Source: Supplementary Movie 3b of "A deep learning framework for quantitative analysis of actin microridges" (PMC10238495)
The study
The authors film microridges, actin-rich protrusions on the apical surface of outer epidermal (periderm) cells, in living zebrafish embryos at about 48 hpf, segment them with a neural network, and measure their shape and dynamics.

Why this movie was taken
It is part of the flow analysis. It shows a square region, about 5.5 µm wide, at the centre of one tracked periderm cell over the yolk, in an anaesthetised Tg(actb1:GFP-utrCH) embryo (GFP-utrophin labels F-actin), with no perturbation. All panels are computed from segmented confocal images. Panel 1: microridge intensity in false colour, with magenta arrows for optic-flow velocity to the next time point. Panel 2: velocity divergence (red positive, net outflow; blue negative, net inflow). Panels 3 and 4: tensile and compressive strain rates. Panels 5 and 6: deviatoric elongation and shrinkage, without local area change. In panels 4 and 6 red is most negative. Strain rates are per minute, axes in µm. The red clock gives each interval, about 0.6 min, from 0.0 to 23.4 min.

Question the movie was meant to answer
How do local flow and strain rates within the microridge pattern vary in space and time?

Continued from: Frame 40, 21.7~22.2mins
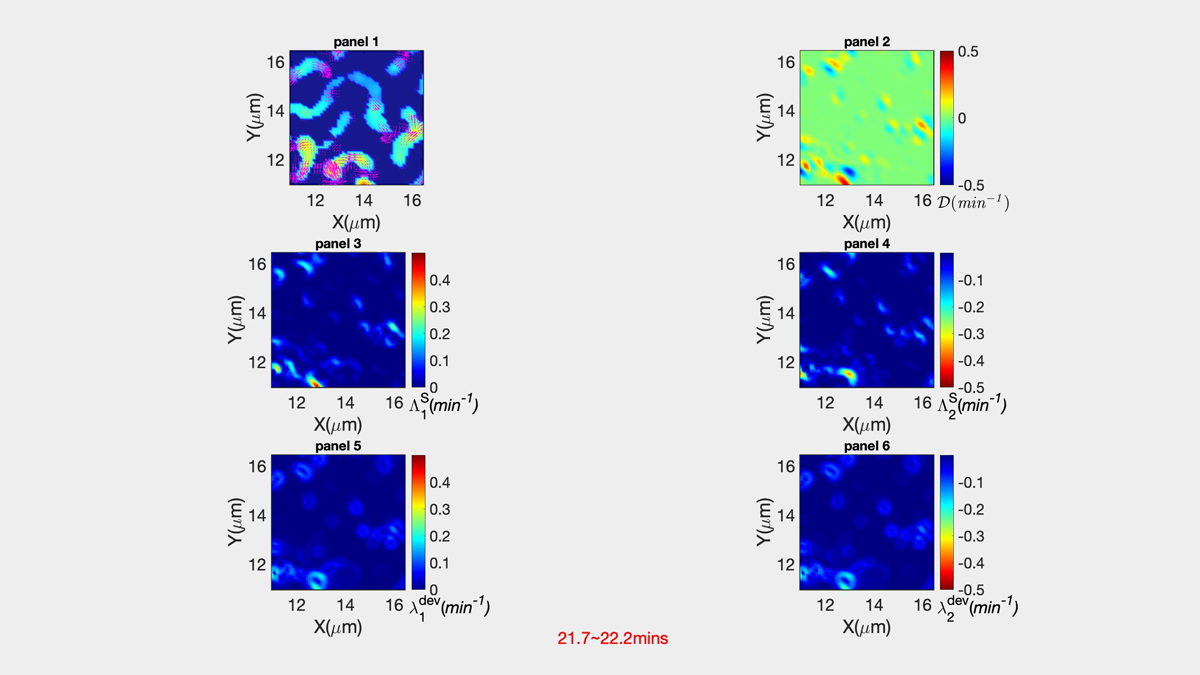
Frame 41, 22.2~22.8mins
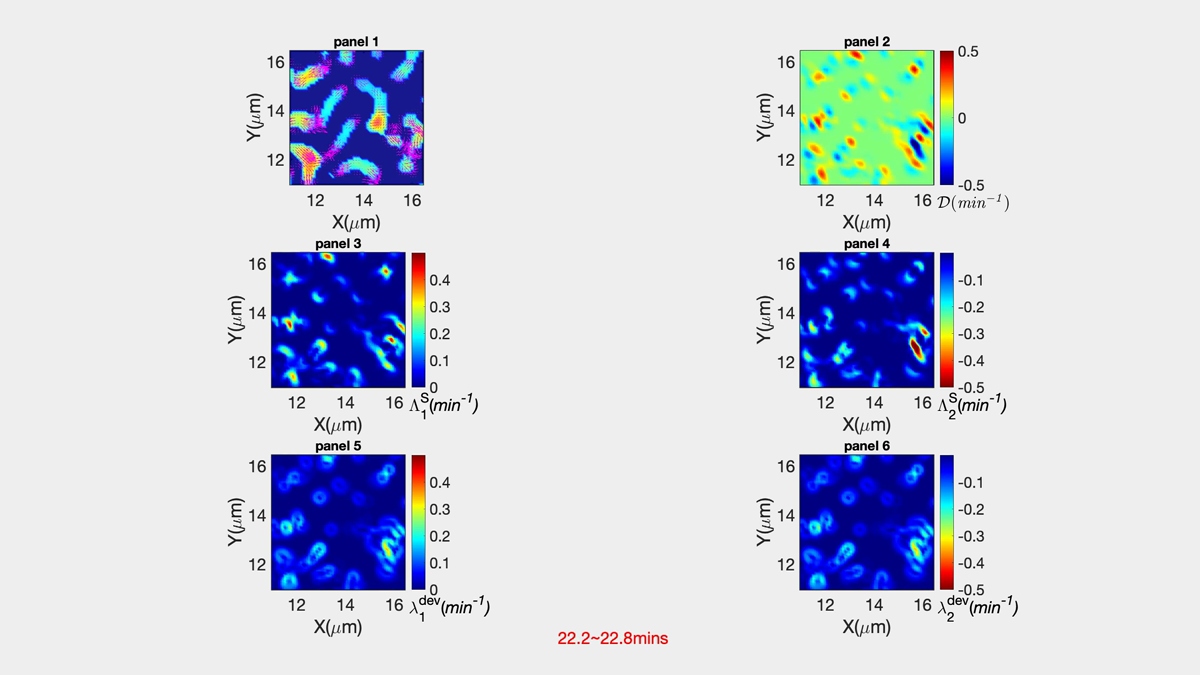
The periderm cell breaks the arch into separate ridges and moves its strongest remodelling to the right edge. The arch's crown has lost its F-actin signal and its left limb has split, although strain there was weak in the preceding interval. Thin actin bridges were therefore probably disassembled rather than torn, though a focus change could hide them, since ridges look different across the whole patch.

The right-edge ridge, rich and thick one interval ago, is now dimmer and patchy, so the join I suggested there is not secured. Compression beyond −0.5 per minute now sits on it, with strong inflow beside outflow and deviatoric strain near 0.3. This peak follows the thinning, so it may mark actin regathering or ridge movement rather than the cause of breakup. Meanwhile the right limb's lower end has gained F-actin but strains modestly. A weak compression band spans the gap between them, perhaps a renewed link.

The lower-left ridges remain active, but less intensely.

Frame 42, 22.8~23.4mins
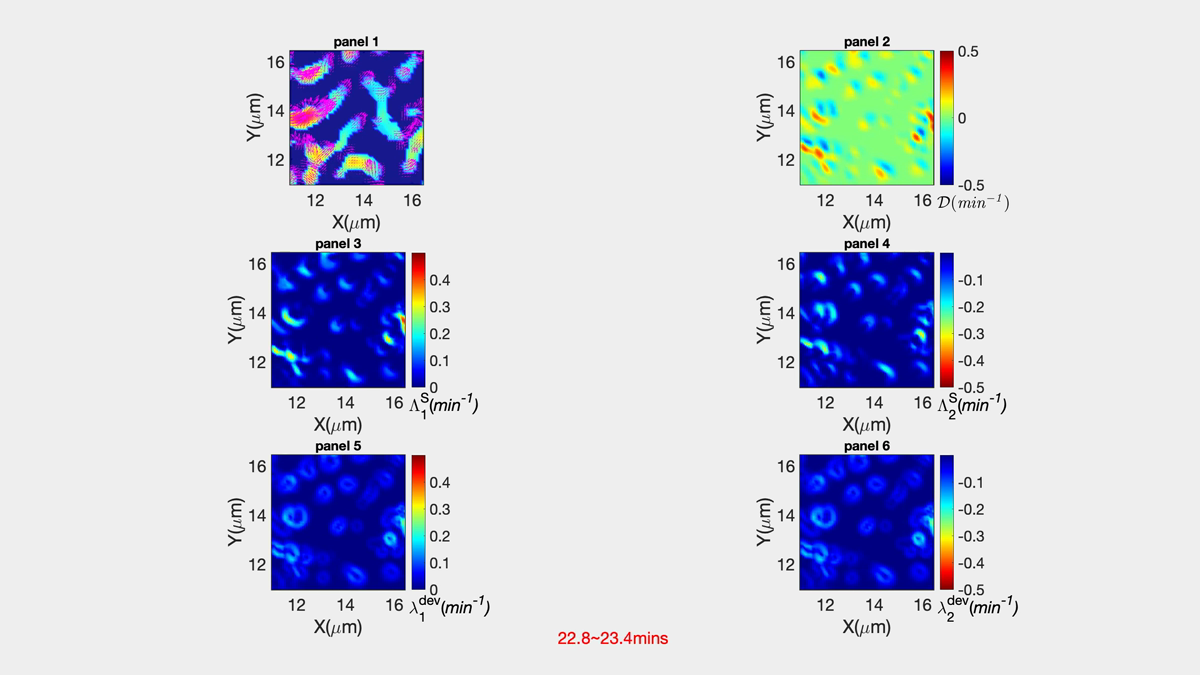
The periderm cell eases its strain and rejoins some ridges in this last interval. The patchy right-edge pieces now form one continuous upright ridge with moderate F-actin signal, as expected if the strong compression there regathered actin. That compression has fallen from beyond −0.5 to about −0.3 per minute, although tension still reaches about 0.4. The weak band toward the arch's right limb has faded without a visible join, while the limb's F-actin-rich lower end has dimmed and probably spread or lost actin.

On the left, the arch's former limb has joined an F-actin-rich block, and the slender diagonal ridge has met the lower-left ridge, where tension is about 0.35. The arch's crown, however, stays open, so its loss is better supported than the brief split in the left limb, which focus or segmentation could have produced.

This layout closely resembles the one at clock 0.0, with the same separate diagonal ridges and curved ridge right of centre, and matches it far better than the images of 18.3~20.0 min. The clock's last images therefore probably precede its first.

Overall, strain stayed local and irregular, concentrating at ridge sites rather than spreading evenly. Pulsed actomyosin contraction or local actin turnover could explain this, but neither was imaged directly.

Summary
The periderm cell builds its microridges from actin-filled folds of apical membrane. Other zebrafish work shows a need for Arp2/3 (PMC6704121) and fast actin turnover, with ridge length insensitive to myosin II inhibition in older larvae (PMC4309568), although cortical contraction helps ridge precursors coalesce (PMC7535935). Here, GFP-utrophin shows F-actin ridges that join, branch and separate while strain stays patchy.

The clock order is probably wrong. At 5.6, 11.7 and 17.8 min the whole cell's pattern swaps for one image, and it switches again at 20.6 min; those images match one another, and the last image (23.4 min) matches clock 0.0. Placing 5.6, 11.7, 17.8 and 20.6–23.4 before 0.0 makes every successive pair match well, as if numbered files had been sorted as text. The history is then gradual: one arch loses its crown (22.2), its right limb becomes the ridge right of centre (from 0.0), that ridge reaches the top edge (9.5) and fuses with a block below it (13.3), and the lower bar's actin gathers in an upright ridge (18.3). Strain at 5.0–6.1, 11.1–12.2, 17.2–18.3 and 20.0–20.6 min probably compares unlike images and should be ignored.

Among reliable intervals, strong sites at 0.0–0.6 gave way to lulls at 0.6–1.1 and 2.2–2.8; the lower-left corner stayed active from 6.1 to 8.9, and widespread lulls came at 10.6–11.1 and 18.9–20.0 min.

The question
The movie answers the question partly. In space, strain is confined to submicrometre sites, mostly on or at the edges of ridges, where outflow adjoins inflow and tension usually peaks close to compression; only about a tenth of the patch exceeds 0.1 per minute in compression. In time, roughly four in five strong sites last a single 0.6 min interval, yet strain maps resemble the next one more than distant ones, and a few sites persist for up to five intervals. No fixed rhythm is evident. Compare strong sites at 0.0–0.6, two zones at 7.8–8.3, a near-general lull at 10.6–11.1, three compact sites at 15.0–15.6 and weaker scattered sites at 22.8–23.4 min. Clipped scales, intensity-based flow, misordered images, whole-cell shifts of up to 0.7 µm and a single patch limit rates, causes and generality.

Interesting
First, F-actin abundance and strain are only weakly linked: within ridges, brighter places strain slightly more on average (rank correlation about 0.2), but the lower-left bar is rich and weakly strained at 10.6–11.1 min, as is the lower bar at 15.0–15.6. Ridge actin may be passive unless the cortex pulls or turnover changes. I am fairly confident of the weak link, not its cause; image myosin II with utrophin, then inhibit myosin.

Second, outflow and inflow on opposite flanks of the long ridge swap sides between 13.3 and 15.6 min. The cell shifts by 0.7 and 0.3 µm at 13.3–13.9 and 15.0–15.6, which can explain those two intervals, but it is almost still at 14.5–15.0, when strain is strong and the flanks are reversed. Displacement and local actin change are probably mixed. Confidence is moderate; register whole cells first, and run the analysis on rigidly shifted images as a control.

Third, once reordered, the pattern drifts slowly: whole-cell similarity falls from about 0.8 after 0.6 min to 0.5 after 5–6 min, so individual ridges stay recognisable while their links change. Keratin may hold the paths, since the keratin ridge pattern survives when Arp2/3 inhibition disrupts the actin one (PMC7535935). Confidence in the order is high, in keratin's role here low; check acquisition times, recompute the flow, and film keratin with utrophin.

